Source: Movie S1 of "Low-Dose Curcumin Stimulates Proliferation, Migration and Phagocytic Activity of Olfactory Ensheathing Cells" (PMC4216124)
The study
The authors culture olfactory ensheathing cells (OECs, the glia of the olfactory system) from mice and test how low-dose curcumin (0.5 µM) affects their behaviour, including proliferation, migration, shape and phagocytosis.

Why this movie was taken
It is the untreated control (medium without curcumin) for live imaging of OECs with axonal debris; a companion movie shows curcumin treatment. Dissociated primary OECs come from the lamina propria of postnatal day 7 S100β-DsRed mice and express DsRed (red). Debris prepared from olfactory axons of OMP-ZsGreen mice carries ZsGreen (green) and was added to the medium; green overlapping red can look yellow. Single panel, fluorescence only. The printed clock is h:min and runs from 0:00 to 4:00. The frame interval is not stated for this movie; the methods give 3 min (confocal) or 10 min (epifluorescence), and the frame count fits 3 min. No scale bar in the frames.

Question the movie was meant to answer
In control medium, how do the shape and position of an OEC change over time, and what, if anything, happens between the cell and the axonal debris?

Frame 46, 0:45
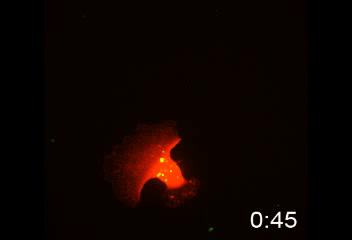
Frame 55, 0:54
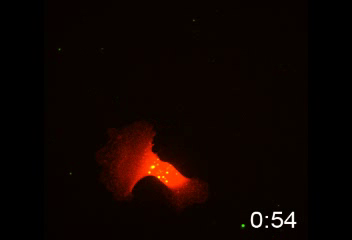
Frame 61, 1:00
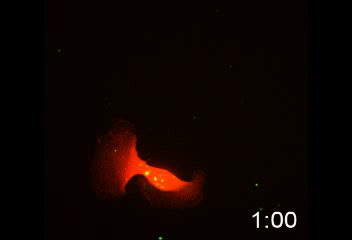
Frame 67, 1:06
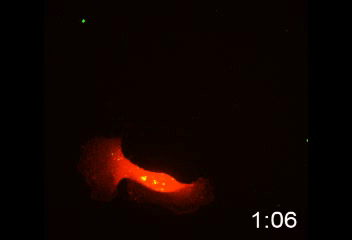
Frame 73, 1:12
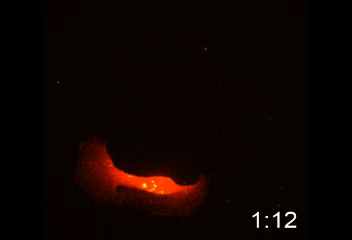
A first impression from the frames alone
New leading edges start twice at taut, pointed rear corners. Seen: short spikes at the rear corner at 0:39 become a ruffled lamella by 0:45. At 1:24 a curl sprouts from the body corner that sharpened at 1:18 to 1:21, and it becomes the fan the body later enters. Known: tension usually suppresses protrusion at the rear of a migrating cell. Inference: corners between concave arcs may be special because an adhesion persists there, the membrane curves sharply, or tension suddenly drops when a neighbouring adhesion releases. Any of these could permit local Rac activation. Two events at the same kind of site suggest a rule rather than random initiation.

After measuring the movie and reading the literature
Glial cell grows new fronts; corner rule unproven
One olfactory glial cell, probably curcumin-treated despite its control label, twice grew a new front from its bare side at or beside a convex corner, but only 3 of 7 such corners did so (about 2 expected by chance), so a corner rule is not shown and its cause was not tested.

The tests that would settle a corner rule, many cells with adhesion, tension and Rac imaged, cannot be run on these files. What can be counted in this one cell does not establish the rule, though it leans its way.

The cell has a broad sheet on one side and a bare body on the other. Twice a new sheet starts on the bare side; both are real. At 0:36-0:39 the lower right corner of the body turns by 55-65° and carries a faint spike. At 0:42 there are two spurs, one at the corner and one about 20 pixels along an edge that was nearly flat at 0:36; by 0:45 a ruffled sheet fills the gap between them. The second sheet fits the claim better: the right shoulder sharpens from about 20° to 50° by 1:18-1:21, a curl appears at 1:24, and the body later moves into the fan.

Until 2:15 I tracked seven body corners above 40°. Three protruded within 6 min, against 1.9 expected from other bare edge in the same frames (P 0.26). Counted frame by frame, 5 of 16 protruded against 2.9 expected (P 0.10). In favour, points turning 40-80° protruded in 38.5% of cases against 13.5% overall, but these repeat the same few events. Against, a spiked 53° corner stayed quiet, other sheets began on flat or concave edge, and onset sites ranked no more convex than chance (0.51-0.60, p 0.17-0.46). So a strict rule fails and a modest bias remains open.

Cause is untested. Area loss was at its lowest just before the second event, which speaks against sudden release there, and no debris lay at either site at onset. In the companion movie one ruffle sprouts at a body-process angle, yet others start along straight shafts.

Fig 5H, labelled curcumin, prints this cell at 0:00, 1:51 and 3:15 and arrows the second fan; Fig 5G, labelled control, prints the other file. The legends say the reverse. The files are probably swapped and this cell probably treated, which matters because the paper reports more lamellipodia with curcumin.

The nearest known work is PMC3237434: fibroblasts on square islands extend lamellipodia from corners through paxillin and Rac. Spontaneous changes of polarity are known in Schwann cells, and OEC tails can become fronts. What is left is a weak hint from two events. Ordinary glial repolarisation is the best reading; the likely file swap is the most useful result.

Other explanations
(1) Real corner preference through persistent adhesion and local Rac: 18%. For: event 2 sharpens 6 min before onset; 38.5% v 13.5% at point level; corner lamellipodia are known on square islands. Against: 3 of 7 corners v 1.9 expected, P 0.26; event-level rank p 0.17-0.46; event 1 spans a once-flat edge. The decisive tests (many cells, adhesion and Rac imaging, laser release) cannot be run on these files.
(2) Sudden tension drop when a neighbour detaches: 3%. For: the upper right horn shortens at 0:42-0:45, and total area lost rises to 524 and 537 px in the steps 0:42-0:48 from 302-377 before. Against: spurs precede or coincide with that; median loss over the first 2:15 is 483 px per step, so it is no burst; before event 2 loss was lowest (258 px in each step 1:18-1:24). Whole-cell area is a weak proxy for tension.
(3) The sharpening is the first unresolved part of the protrusion, not its cause. Not separable at 3 min; it would remove corner causation and is held within the best explanation.
(4) Debris contact: <1%. Green outside the body within 16 px of either onset site was at most 2 grey levels, except one reading of 16 at 1:12, 12 min before event 2; the same measure gives up to 194 where particles are present.
(5) Compression, glow or saturation: about 1%; the lamellae persist, grow and carry the body.

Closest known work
Nearest: PMC3237434 (opened). Same: lamellipodia and Rac activity favour corners, needing paxillin; differs: fibroblasts on square adhesive islands, stimulated with PDGF. Left as new: only the suggestion, from two events in one cell, that a self-made corner on a free OEC might act likewise.
PMC4216124 (source, opened): the second fan is arrowed in Fig 5H; no onset sites.
PMC3522601 (opened): Schwann cells change spontaneously among one-, two- and many-ended forms; same kind of glial repolarisation; no corner analysis in passages read.
PMC5498622 (opened): OEC tails become fronts after front myosin inhibition; active myosin is higher at the front than in soma or tail, which weakens the assumption of a tense rear; induced, not spontaneous.
PMC3914813 (opened): random nucleation model of transient lamellipodia.
PMC7380942 (opened): Rac/Rho waves; several competing lamellipodia on ROCK inhibition.

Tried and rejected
Curvature on the whole-cell mask missed event 2 through body glow: failed its positive control, discarded. Pooled point test of a check (18% and 12% protruding above 50° and 70°, 4-8% elsewhere) mixes horns and tail and repeats events. The first corner count (5 of 21) wrongly included 5 horn tips and had no baseline; a check corrects it to 16 body corners, 7 tracks, with same-frame expectation, and this moved the result toward the claim without reaching significance. Event rank at radius 8 px could miss event 1's corner, 12 px away; radii 12 and 16 gave the same conclusion (event 1 rank 0.54 to 0.75). The detector finds both claimed events. My earlier statement that low area loss covers 1:15-1:24 is corrected: it is 1:18-1:24. Grouping into 7 tracks was by eye, and the P values treat corners as independent. Focus and bleaching not measured separately.

